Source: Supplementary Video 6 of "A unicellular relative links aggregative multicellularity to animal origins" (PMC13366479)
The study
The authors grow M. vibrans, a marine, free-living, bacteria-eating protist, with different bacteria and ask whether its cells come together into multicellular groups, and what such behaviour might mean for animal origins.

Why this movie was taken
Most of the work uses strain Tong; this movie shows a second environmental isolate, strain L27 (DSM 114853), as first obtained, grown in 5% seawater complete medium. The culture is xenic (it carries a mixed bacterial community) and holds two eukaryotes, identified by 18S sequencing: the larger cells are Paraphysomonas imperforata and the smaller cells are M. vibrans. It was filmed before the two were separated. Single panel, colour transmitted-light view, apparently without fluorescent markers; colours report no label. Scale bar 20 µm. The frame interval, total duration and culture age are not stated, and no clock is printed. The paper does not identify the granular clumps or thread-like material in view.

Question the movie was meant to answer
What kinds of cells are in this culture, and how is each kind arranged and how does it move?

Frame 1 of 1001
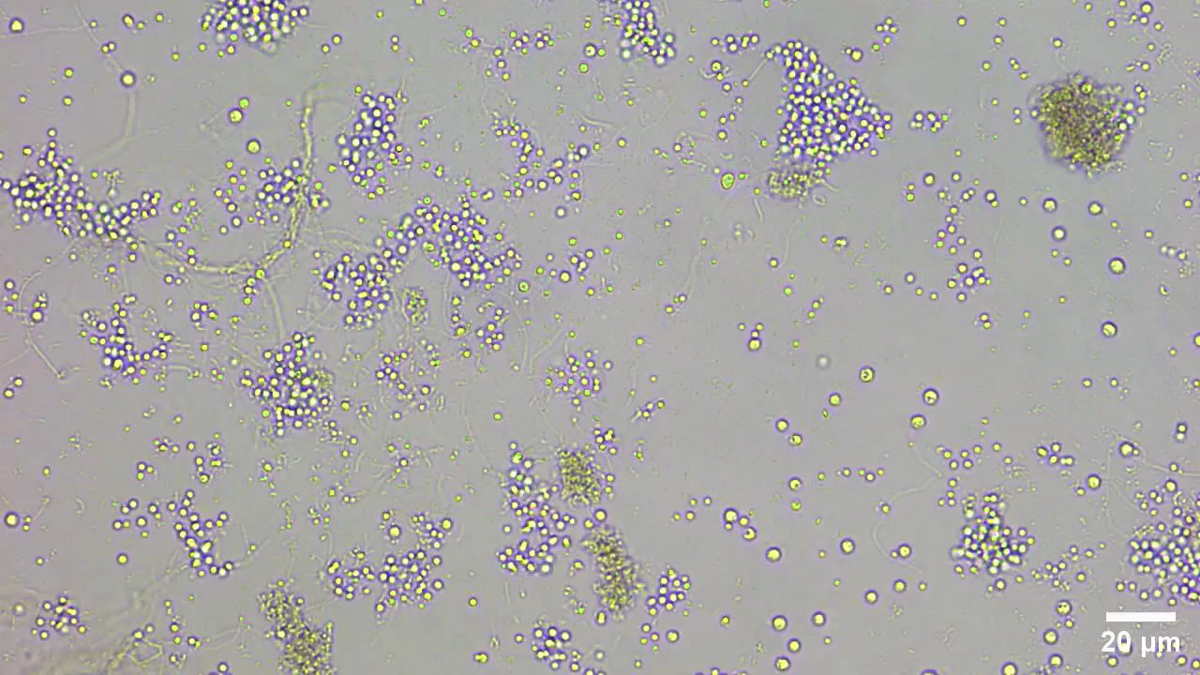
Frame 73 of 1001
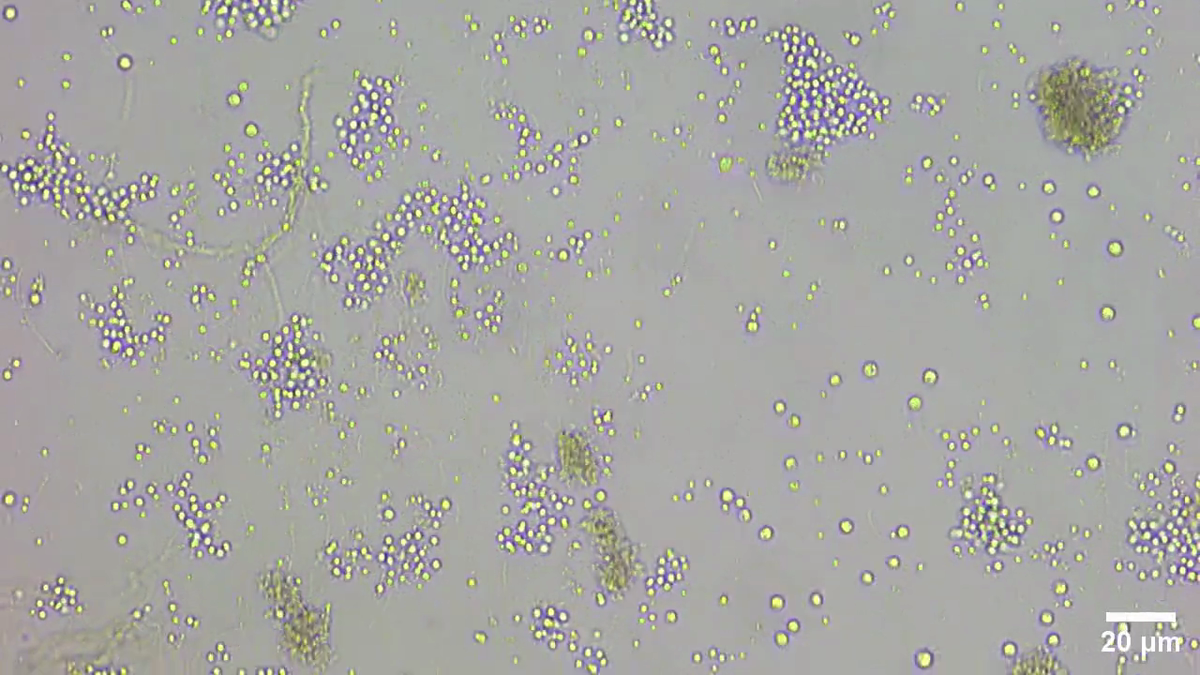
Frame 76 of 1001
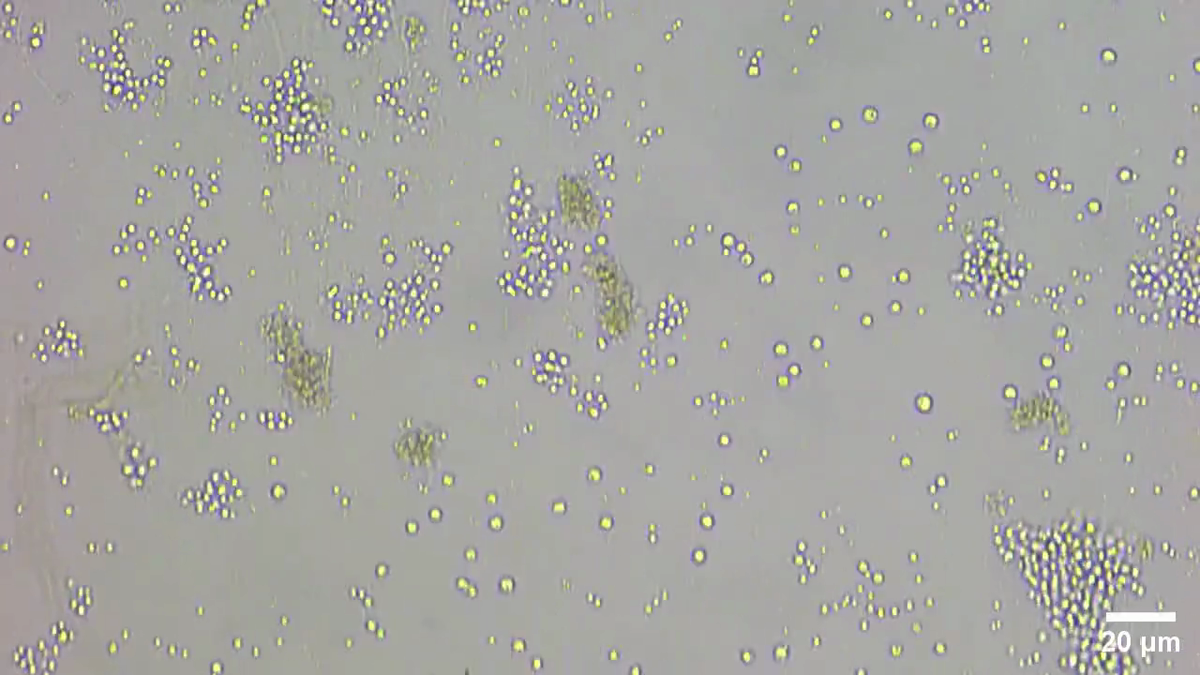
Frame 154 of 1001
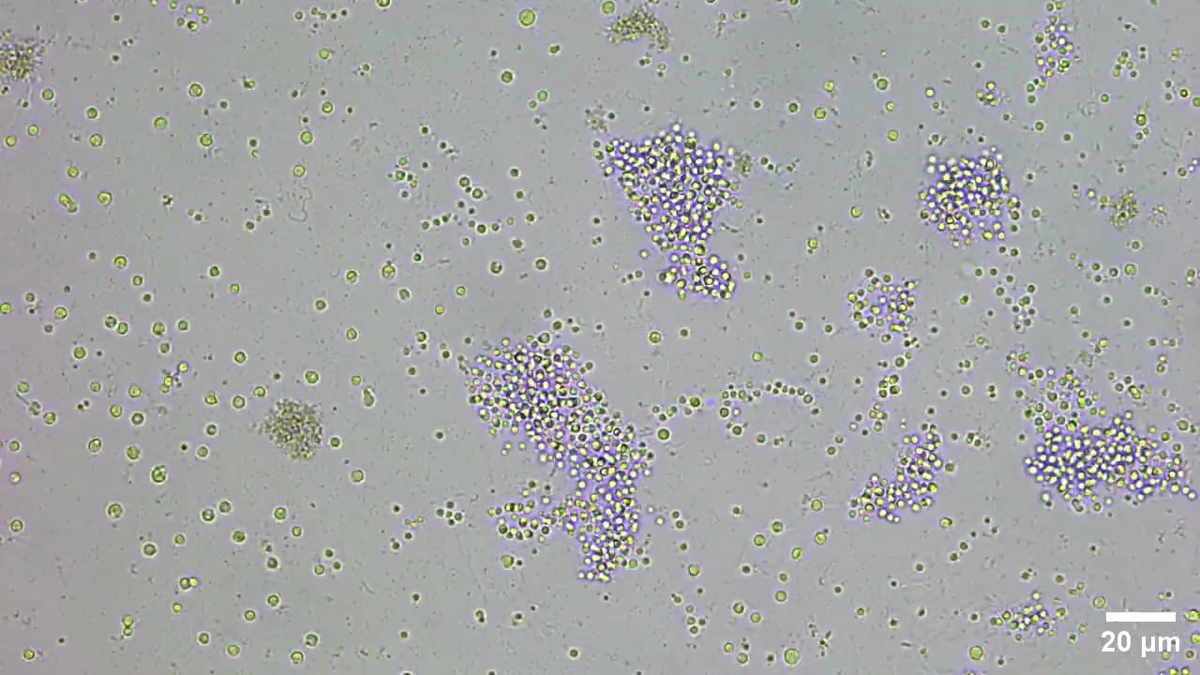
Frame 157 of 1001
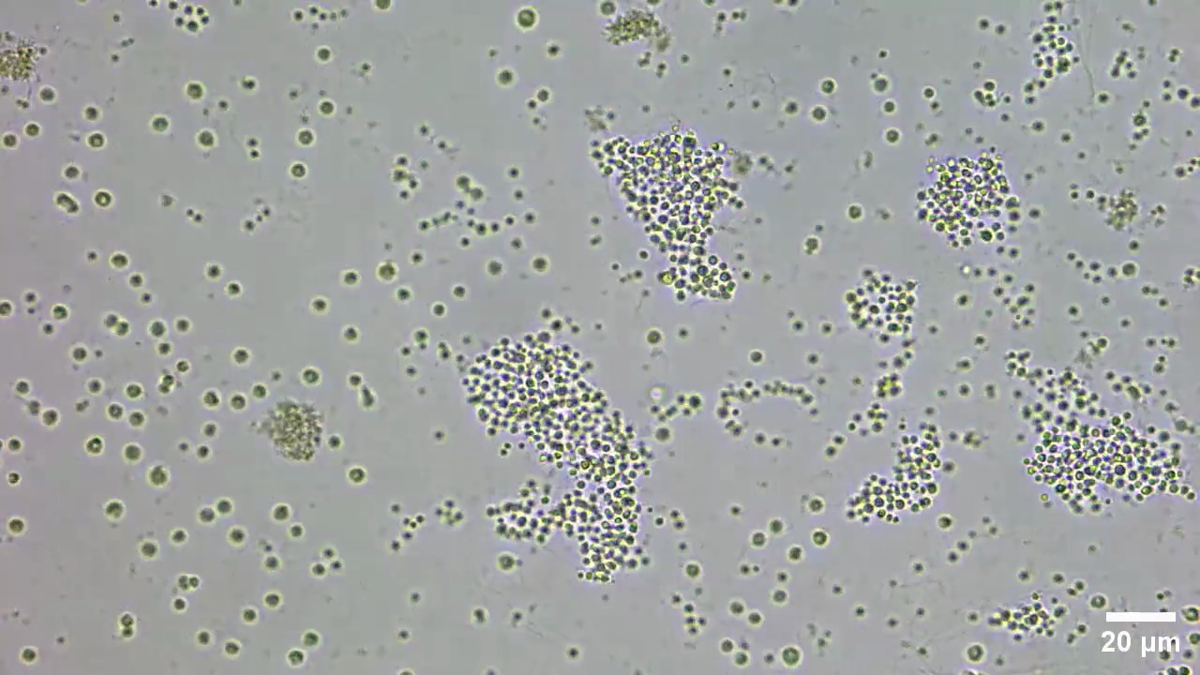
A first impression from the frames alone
Branching threads run from group to group and fray into finer fibrils. In the opening field one thick thread passes along an elongated small-cell group, branches, and sends an arm toward a compact group. Another bundle nearby frays into finer strands. Around frames 397-425 threads again leave one group, fan out next to a large mass and continue toward a group with a clump. In frame 906 a thread appears to enter one side of a group and leave the other. The notes treated threads as incidental because one near frame 838 was mostly bare, but these places suggest that some groups sit on a thread network. The threads may be bacterial filament bundles or secreted matrix that seeds groups or records where cells were. Chance overlap in a crowded culture is the main alternative.

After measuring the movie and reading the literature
Fraying threads meet cell groups by chance
A mixed culture of Ministeria vibrans contains long branching cords that fray into finer fibres, but in the four views traced only 1 of 11 cord networks crossed cell groups more than the same curve shifted nearby at random, and what the cords are made of is unknown.

What could not be tested comes first. The material of the cords was not stained or sequenced, branch points were not randomised separately, the movie is a stage tour so no group is seen forming, and the large-cell control was unusable. The other movies cannot decide: four are too coarse and one is a small field.

The threads are real. In the opening field a cord passes an elongated group of small cells, branches, and sends an arm to a compact group; a second bundle frays nearby. In frames 409-427 a cord enters and leaves one group, splays beside the large mass, and a cord emerges from the mass toward a group with a granular clump; the link under the mass is inferred. In frame 905 a thread enters one side of a group and leaves the other. The cords stay put between frames 1 and 71 and have a bright core of 0.6-1.9 um. They look like bundles of finer filaments.

Whether groups sit on a thread network was tested on 11 hand-traced networks in four views, against the same curves rotated and shifted. Seven of 11 networks have no length in a group, and 11 of 84 groups are crossed. Pooled overlap is 0.200. Shifting locally, which keeps the crowded neighbourhood, gives 0.184 (p = 0.33). Ends near groups are 9 of 27, against about 7 expected. Curves built through groups were detected in 30 of 30 runs, so strong attachment would have been seen; weak or occasional attachment could escape.

Several results go the other way. The frame-411 network has 0.43 in groups against 0.28 locally (p = 0.049), 1 of 11 and uncorrected. Overlap is near significance against whole-field placement (p = 0.064) and above it for other fields (p = 0.015), and small cells are 1.38 times as dense beside cords as the field mean. I read these as shared crowding, because the thread fields hold more groups and the density falls off slowly; that is inference, and some comparison fields overlap or hold a thread. The opening-field network, the basis of the observation, is at local expectation (p = 0.34).

The best reading for these four views is filament bundles, probably bacterial, mostly incidental to grouping. The nearest paper opened is the source itself. The passages read report bacterial biofilm within monoxenic aggregates and the authors' argument against gluing by biofilm, and no cords in L27. I viewed Figs S2 and S6; Fig. 6, Extended Data Fig. 10 and Fig. S5 remain unopened. What is left as new is modest: cords are present, and their overlap with groups is close to chance.

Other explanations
Placement: Local scaffold, some groups seed or spread on cords. For: frame-411 network (1 of 11), p = 0.011 global, 0.049 local; raised density beside cords. Against: no pooled local excess (p = 0.33). About 15%; a weak effect is not excluded. | Trace of former cells, or matrix made by M. vibrans and stretched between groups. For: cords leave opposite sides of groups in frames 411 and 905; the paper reports matrix genes upregulated during aggregation, in its main experiment. Against: fans and the long bare cord in frame 849; untested. About 10%. | Material: fungal or other hyphae, singly or bundled. For: branching, core near 1 um; a bundle of hyphae could also fray. Against: only two eukaryotes are named in this culture. About 15%. | Scratches in plastic or camera artefact. Against: fraying, an arm that blurs out of focus, and cords that shift with the cells as the stage moves. Under 3%.

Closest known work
Nearest opened: PMC13366479, the source (keyword passages). Same: bacterial material associated with M. vibrans groups. Different: within monoxenic aggregates, not as cords between groups in L27. Left as new: only that fraying cords are present in this L27 culture and that, in 4 views, their overlap with groups is near local chance. | PMC9097593 (opened, keyword passages): Fonticula alba, a bacteria-feeding opisthokont amoeba with invasive multicellular collectives; same: multicellular behaviour around bacteria; different: the collectives are made of the amoebae, whereas here the cords are not visibly made of M. vibrans cells. | PMC6753630 (not opened, search abstract): filamentous Chloroflexi scaffolding activated-sludge flocs; same kind of scaffold, different partners. | PMC10903470 (not opened, abstract): filamentous molecules in bacterial biofilm matrix. | PMC5898755 (not opened, opening only): Paraphysomonas imperforata fed a marine bacterium; no cords in the part seen.

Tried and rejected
First group mask included the threads and was replaced by one with a roundness filter. Large-cell control failed twice and is too sparse in a check. Stage-path registration has low-quality jumps, so no full mosaic was made and only 4 views were traced. A check crashed. The p = 0.015 against other fields was not taken as attachment: the four thread fields average 21 groups and 0.130 group area, the 14 others about 17 and 0.100, but those fields are not independent.

